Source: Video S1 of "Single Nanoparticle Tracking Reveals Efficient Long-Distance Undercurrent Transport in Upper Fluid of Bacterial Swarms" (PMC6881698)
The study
The authors let wild-type Bacillus subtilis 3610 swarm on wet agar, where the cells move in a thin layer of viscous fluid. They add gold nanorods (40 × 84 nm, PEG-coated to be electrically neutral so that they do not stick to cells) as tracers and follow single particles to study the fluid. The nanorods are sprayed as a fine aerosol from about 20 mm above, to disturb the colony as little as possible.

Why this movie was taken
It is the basic recording of live swarming cells and nanorods together, near the edge of the swarming monolayer. Single view, inverted darkfield microscope with circular oblique illumination, 20X long-working-distance objective, colour camera. Bacteria appear as dark rods; single nanorods appear as red points (scattering peak 650 nm). No fluorescent label and no printed clock. The tracking analysis in the paper uses steps of about 0.016 s; the playback rate of this file is not stated. Scale bar 15 µm.

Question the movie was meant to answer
How do single nanorods move in the fluid of an active swarm, in the plane of the image and in and out of focus, and how does their motion relate to the bacteria nearby?

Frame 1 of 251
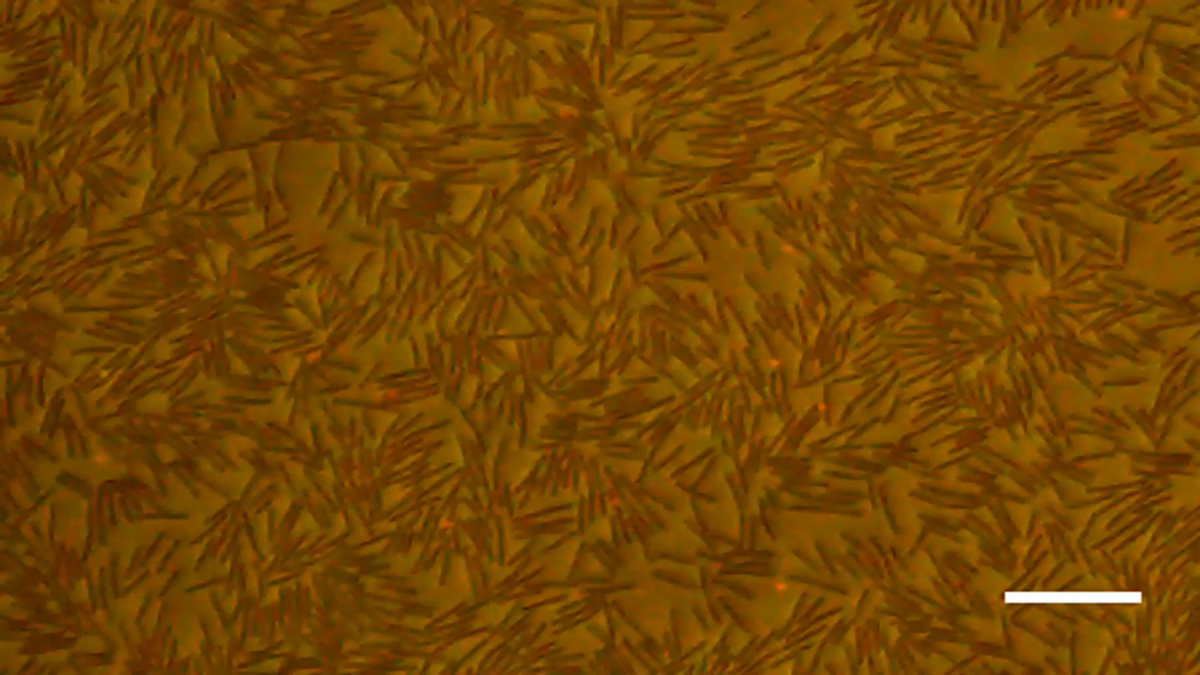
Wild-type *Bacillus subtilis* is spread here as a swarm, a crowd of rod-shaped cells sharing a thin film of fluid on agar. In work on this strain, swarmers carry many flagella along their sides, bundle and rotate them to push through the film, and secrete the surfactant surfactin, which lets the film spread. Each swimming cell drags and pushes the surrounding fluid, and neighbours tend to align by collision and flow into short-lived rafts that move together. Flagella and flow are invisible here, so the neutral gold nanorods serve as reporters: too small to steer themselves and coated so as not to stick, they should go where the fluid and thermal motion carry them.

The colony is in a dense, mostly single-layer state. Cells about 4–6 µm long lie side by side in small rafts, but neighbouring rafts point in different directions, so order is local and no common heading spans the field. Between them lie cell-free pockets of fluid a few micrometres wide, the lanes and gaps in which tracers could travel. Nanorods are sparse, some sharp and some faint, probably because they sit at different depths in the film. One frame cannot show motion; the alignment only suggests active collective swimming.

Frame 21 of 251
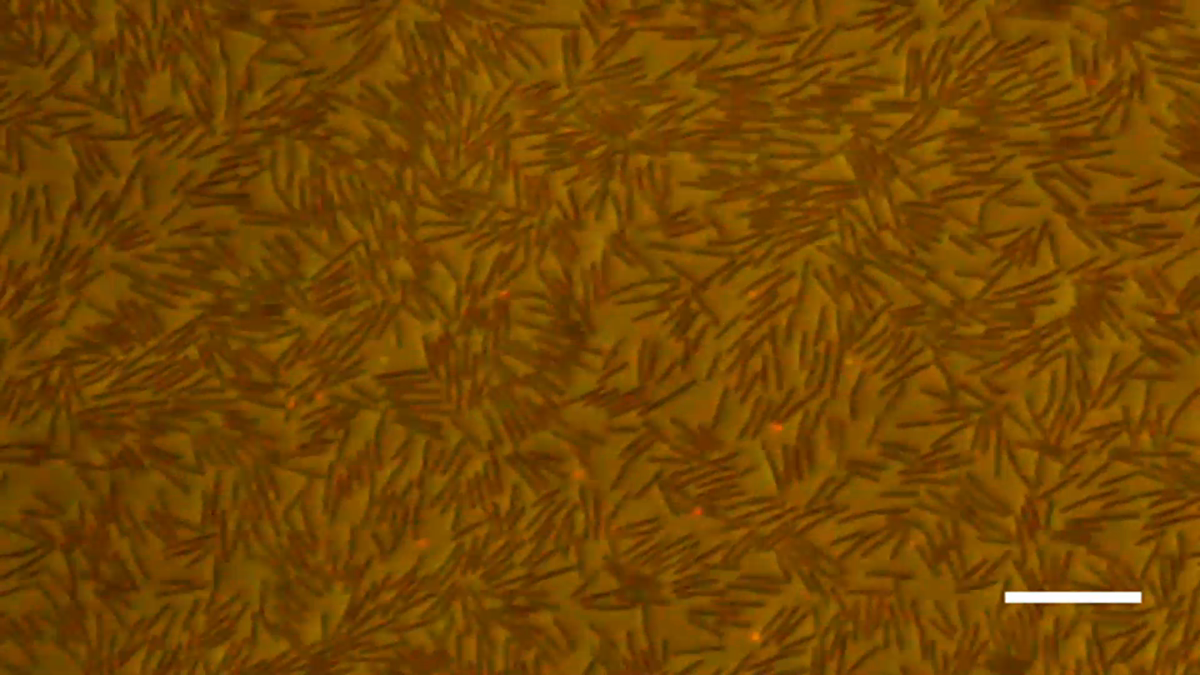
The swarm is actively swimming, which confirms what the first frame's alignment only suggested. The rafts dissolve and reform within these 20 frames. A fan of cells converging on one point, toward the right of the field, persists for about 14 frames and then breaks up into differently oriented rafts. The large fluid pocket at upper left is filled by incoming cells, while gaps open elsewhere. Density stays about the same, so the cells are exchanging places rather than accumulating, as expected if flagellar thrust and collisions keep re-sorting them.

The nanorods report fluid motion that varies over short distances. Two that began about 7 µm apart separate to roughly 13 µm: one travels about 7 µm, the other about 18 µm obliquely past several rafts. A third shifts about 6 µm. Persistent headings suggest that cell-driven flow is carrying them. If frames are about 0.016 s apart, which is unconfirmed, the longest path greatly exceeds ordinary thermal diffusion.

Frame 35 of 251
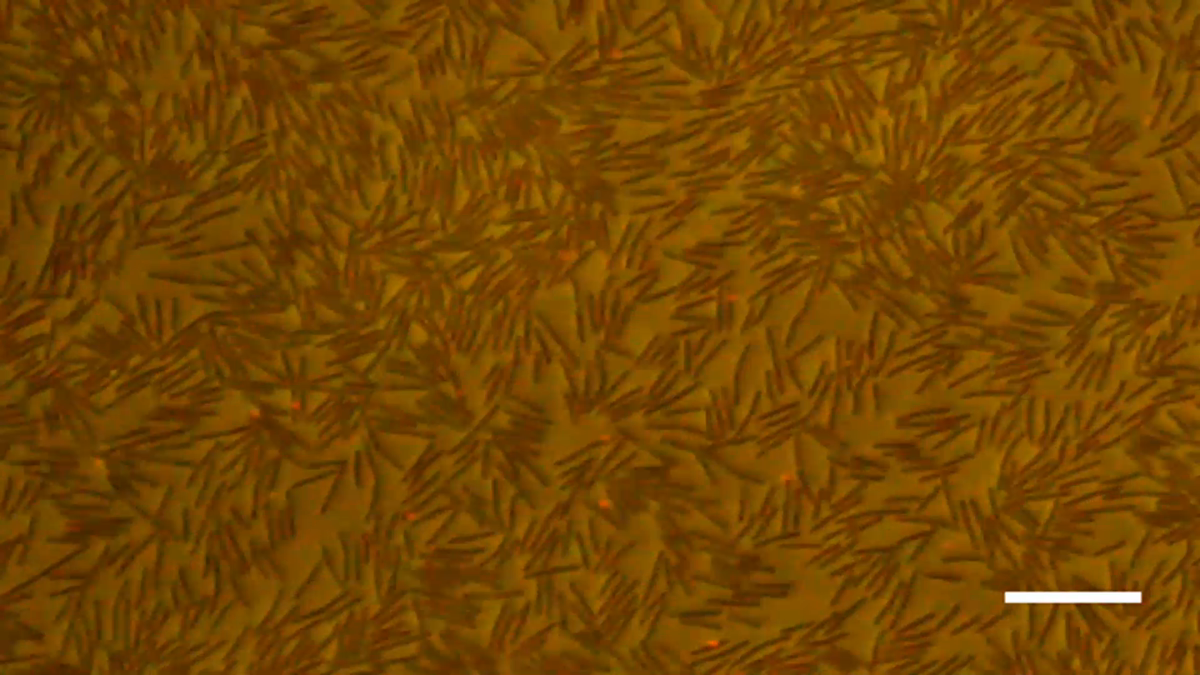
The swarm keeps stirring its film, and the flow it makes differs in direction and strength from place to place. The nanorod pair followed earlier keeps separating. One travels about 10 µm in a shallow arc, while its partner becomes too faint after about frame 25 to follow surely; if its later positions are the same particle, it drifts back and forth, then heads off the other way, ending about 6 µm from its start and 20 µm from the first. A third moves 4–5 µm along a steady heading. Such coherent but turning paths fit tracers passing between the flow fields of successive rafts. Thermal jitter alone should be more erratic. Their brightness rises and falls, possibly as they change depth in the film, but rotation of a rod could do the same.

In the upper right, cells assemble into a new fan around a crowded focus by about frame 28, and it is still present at frame 35, while a nearby pocket closes and others open. Collisions and alignment probably build such clusters, and the fluid around them must flow past the new arrangement.

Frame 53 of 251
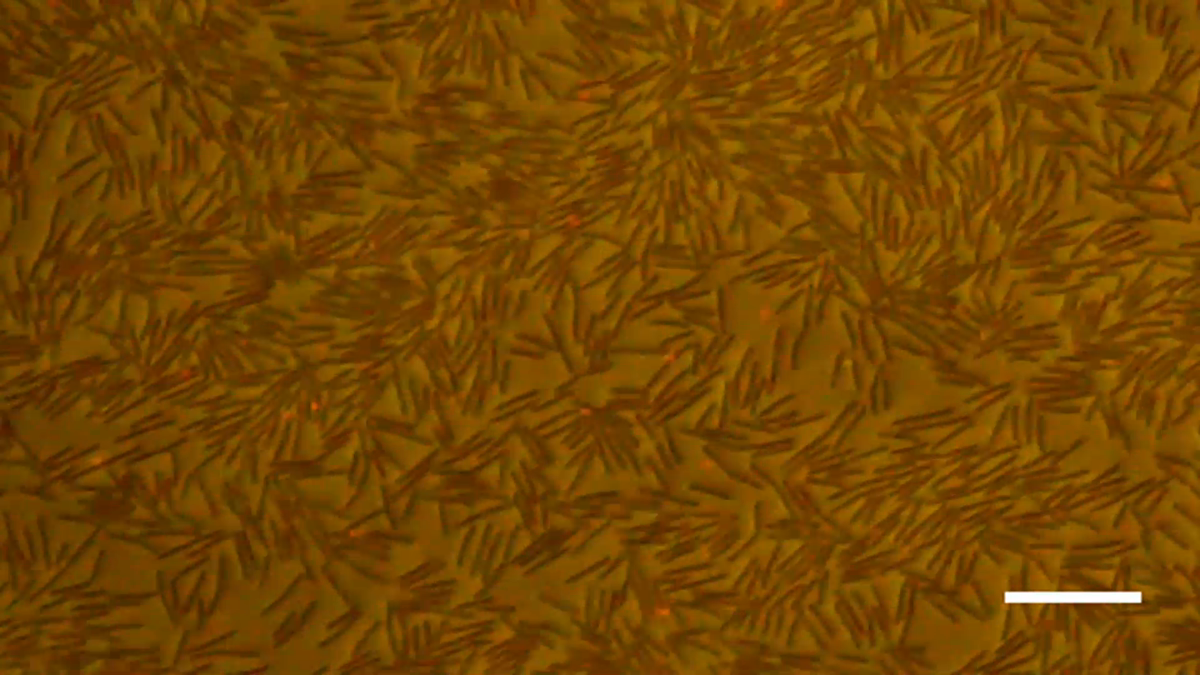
The swarm is still building and dismantling local order. Toward the lower right, rafts that pointed in several directions merge by about frame 47 into one broad band of near-parallel cells, roughly 25 µm long and still aligned at frame 53, with a fluid pocket opening beside it. Repeated glancing collisions between elongated cells, plus shared flow, probably produce this alignment. Meanwhile the crowded focus noted at frame 35 has gone from its former site, and a radial cluster has formed near the top centre.

The nanorods show that stirring changes over time as well as place. A central one travels about 12 µm along a curve, then slows and turns beside the hub of a small fan of cells, where converging bodies may deflect or stall the flow. One lower down barely moves at first, then covers most of its 6–7 µm after frame 44 on a steady heading. A close pair at left, if identities hold, shifts only 2–4 µm. Such intermittency fits passing rafts better than a uniform current.

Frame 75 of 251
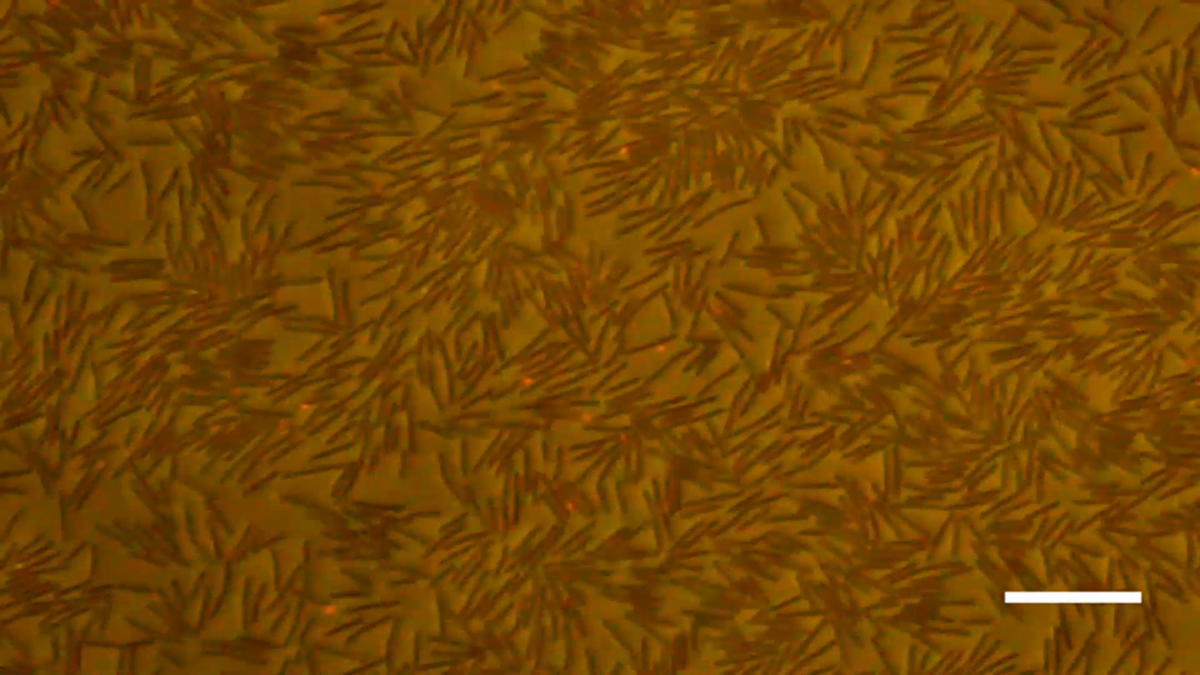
The swarm's order keeps turning over, and a nanorod held at the hub of a radial cluster is swept away. The cluster beside the central nanorod persists, and the tracer stays within about 1 µm until about frame 69. Cells then stream across the hub and the tracer is carried about 7 µm in six frames, while a second nanorod, brought about 13 µm on a similar heading, takes its place. Meeting cells probably hold fluid still between opposed flows, so such a stall can end as soon as the flow changes.

Elsewhere, the aligned band at lower right breaks up from frame 57, and by frame 68 cells of mixed heading occupy its place. A line of cells crosses the neighbouring fluid pocket around frame 64, and incoming rafts then fill it. The cluster near the top centre persists to about frame 60.

Flow stays local. One nanorod below the centre travels about 15 µm in 22 frames on a nearly steady heading, while another to its left drifts about 9 µm a different way. A faint point beside the filled pocket moves less than about 0.5 µm as cells sweep past, so it is probably attached to the agar or is a fixed speck.

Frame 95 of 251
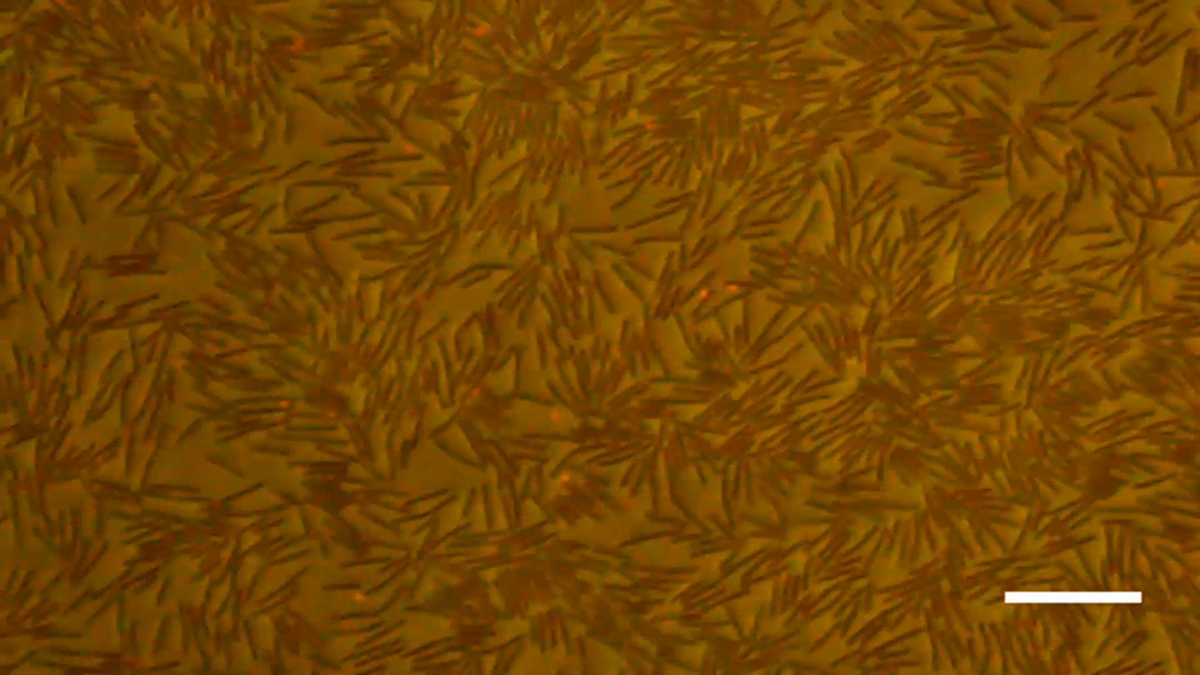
The swarm is arranging cells around several foci at once, with fluid left open beside them. Right of centre, cells form a fan that persists to frame 95. Two more foci, one left of the top centre and one at upper right, appear by about frames 85–88 and remain, while a pocket opens beside the upper-right fan. Cells meeting from different headings probably create these patterns. They do not form a standstill: on average, cells in such clusters change places about as fast as cells elsewhere in the movie.

Flow seems gentler around most tracked nanorods. The central one moves about 5 µm, mainly in two bursts before frame 88, then nearly stops; one below it wanders, ending about 3 µm away. If identities hold, two others approach from about 7 to 3.5 µm apart, so the same stirring that separated an earlier pair can bring tracers together. A nanorod near the top dims after frame 82 as cells crowd around it, perhaps through a depth change, rotation or overlying cells.

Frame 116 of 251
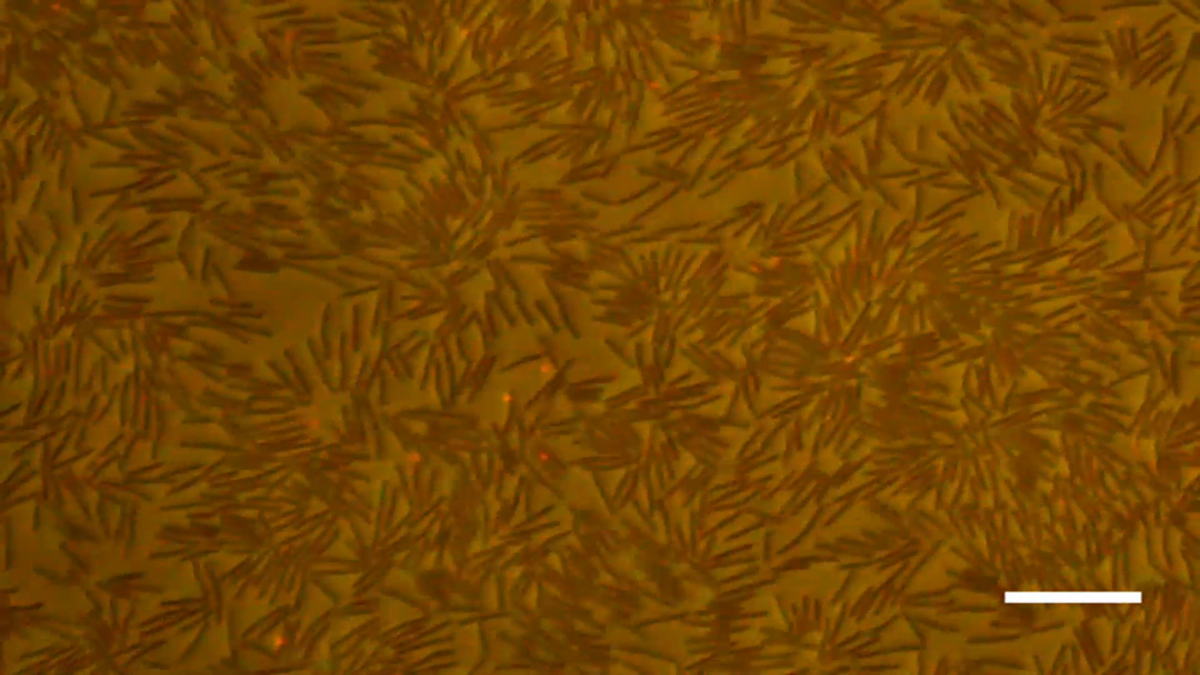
The swarm is arranging its monolayer into several radial clusters while fluid pockets open in the spaces between them. To the lower right of the earlier right-of-centre fan, cells of mixed heading form a new cluster by about frames 109–113, still present at frame 116. Another star-like group sits near the centre, the upper-right focus persists, and pockets open at left and above centre. The cells probably reorient around points where streams meet rather than pile up there, since clusters in this movie show no net inflow of cells.

The approaching nanorod pair now travels together for about 6 µm and, if identities hold, ends about 2 µm apart, as expected when both share one local current. Near the centre, two others probably pass each other in opposite directions: one covers about 5 µm by frame 102, then slows, while the other travels about 8 µm overall. Flow can therefore reverse over a few micrometres. A point beside the right-of-centre fan stays nearly fixed despite brightening and dimming, so it is probably attached, with passing cells altering its visibility.

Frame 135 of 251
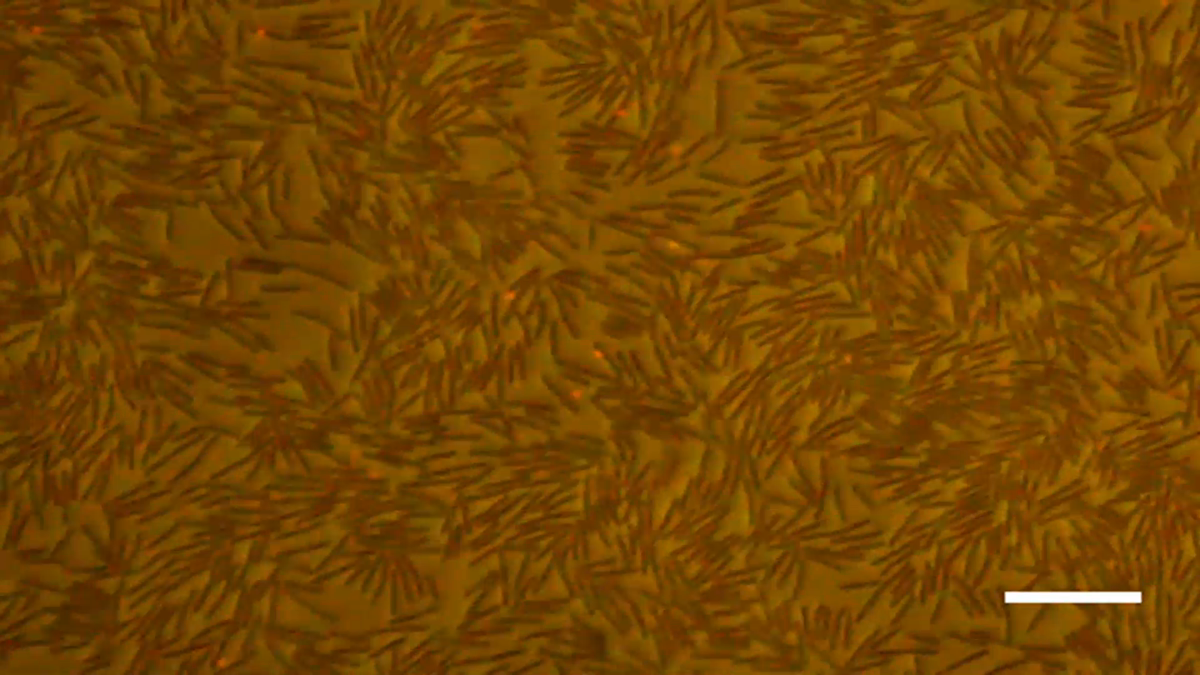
The swarm is converting two of its radial clusters back into rafts. The star-like group left of centre still radiates around frame 125, then loosens, and by frames 132–135 obliquely aligned cells occupy its place. The lower-right cluster likewise gives way to more parallel cells. Cells probably leave these stars by turning and realigning with neighbours. A new fan has gathered near the top centre by frame 129, with fluid pockets beside it.

Three nanorods that began within about 10 µm of each other show how local the flow is. One travels about 11 µm on a nearly straight course toward the dissolving star. The second moves about 6 µm, mostly before frame 129, then stalls. The third shifts only about 1 µm until frame 125, then curves through about 11 µm, closing on the second. Local currents thus start and stop independently. Near the upper-left corner, another nanorod drifts 3–4 µm. The point beside the right-of-centre fan has still not moved although cells around it have rearranged, strengthening the case that it is attached.

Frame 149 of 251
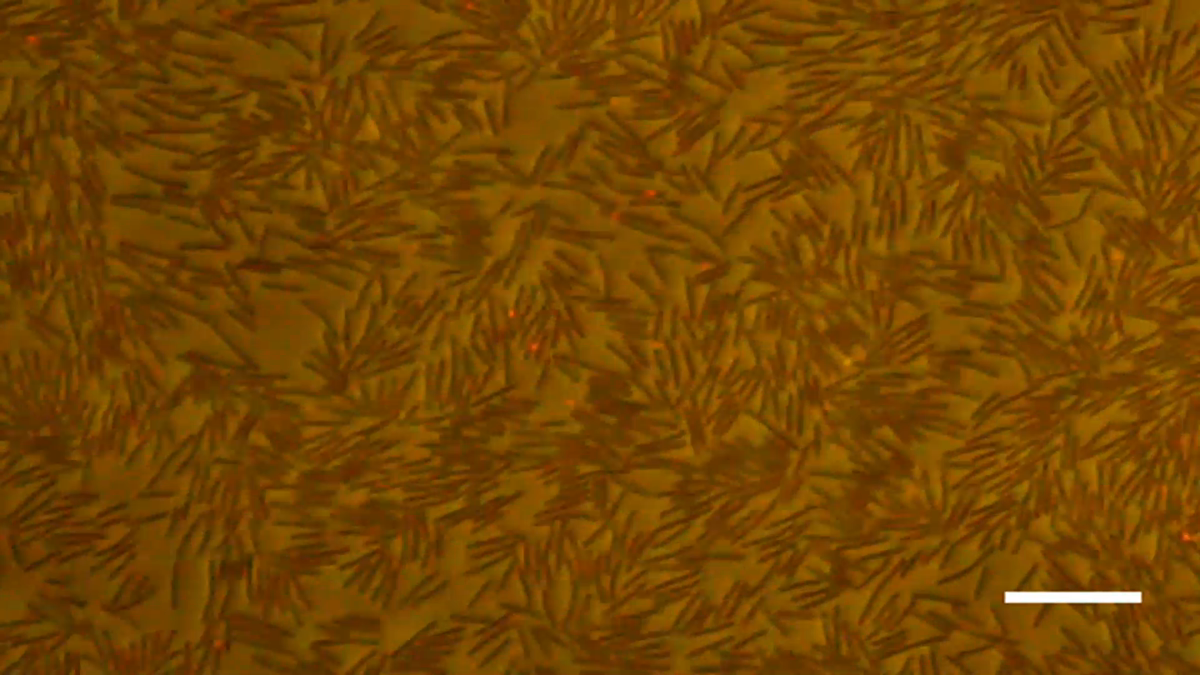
The swarm's local currents bring some nanorods together while pulling others apart. If identities hold, the pair that had just closed to about 5 µm separates to roughly 13 µm as its members go opposite ways. One moves about 6 µm, mostly after frame 140. The other moves about 7 µm, most of it by frame 140, and approaches a third nanorod, narrowing that gap from about 13 to 4–5 µm. Proximity therefore gives no lasting shared path. Probably the nearby rafts rearrange and the flow between them splits. A nanorod near the right edge turns through about 5 µm.

At right, cells briefly line up across the field's long axis around frames 142–144. A radial cluster then stands out above them, and fluid pockets open beside and below it by frames 147–149. Cells are probably reorienting where streams meet, with fluid filling the space they leave. The point beside the former right-of-centre fan fades around frames 142–144, then brightens at the same spot, as expected if it is attached and crossing cells obscure it.

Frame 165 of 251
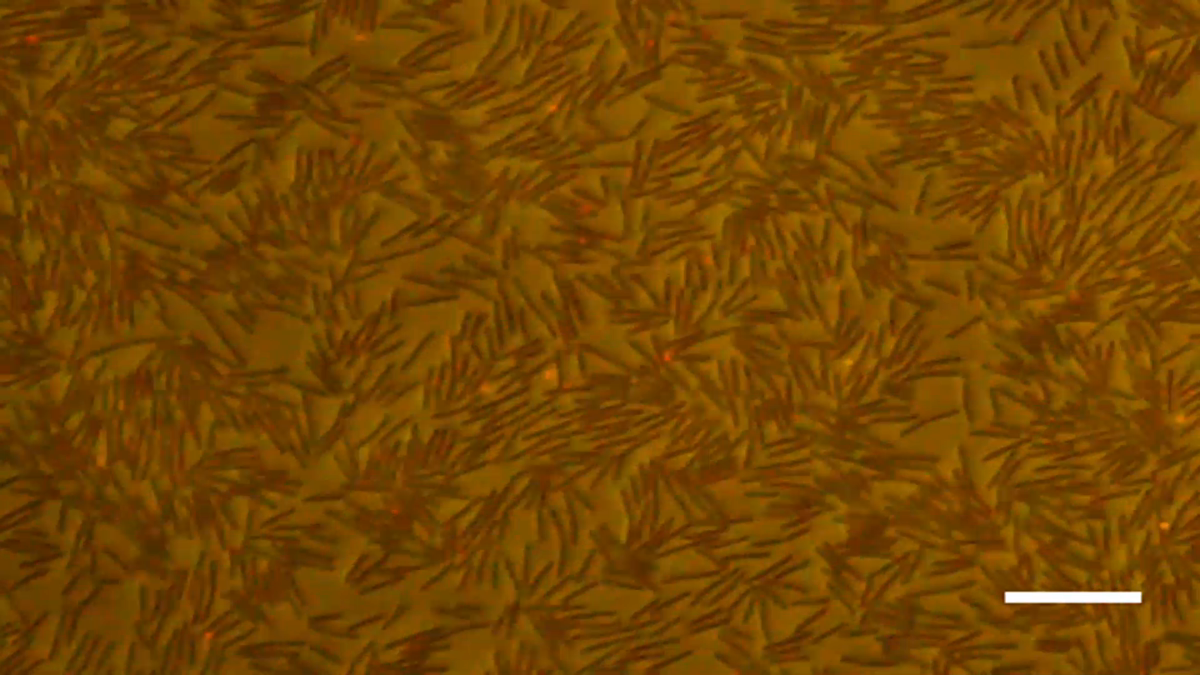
The swarm's stirring draws two nanorod pairs together and then lets both separate again, so approach and separation are successive phases of a changing flow. The upper central pair closes from about 4.5 to 2 µm by frame 154, drifts together until about frame 160, then opens to 3–4 µm. The lower pair closes from about 4.5 to 2.4 µm by frame 157, then widens to about 7 µm, mostly because one member is carried away while the other slows. Meanwhile two nanorods only 5–10 µm to their right stay within about 2 µm; one sharpens, perhaps through depth, rotation or less cell cover. Near the top, another probably travels about 12 µm along a gentle curve.

Below these tracers, crowded mixed-heading cells become an oblique raft by frames 160–165, a reorganization that could redirect nearby flow. At right, fluid pockets open beside dense fans. The suspected attached point beside the former right-of-centre fan keeps its position. The nanorod near the upper-left corner, which had drifted earlier, now stays within about 0.3 µm, so it has probably become stuck to the agar or to material there.

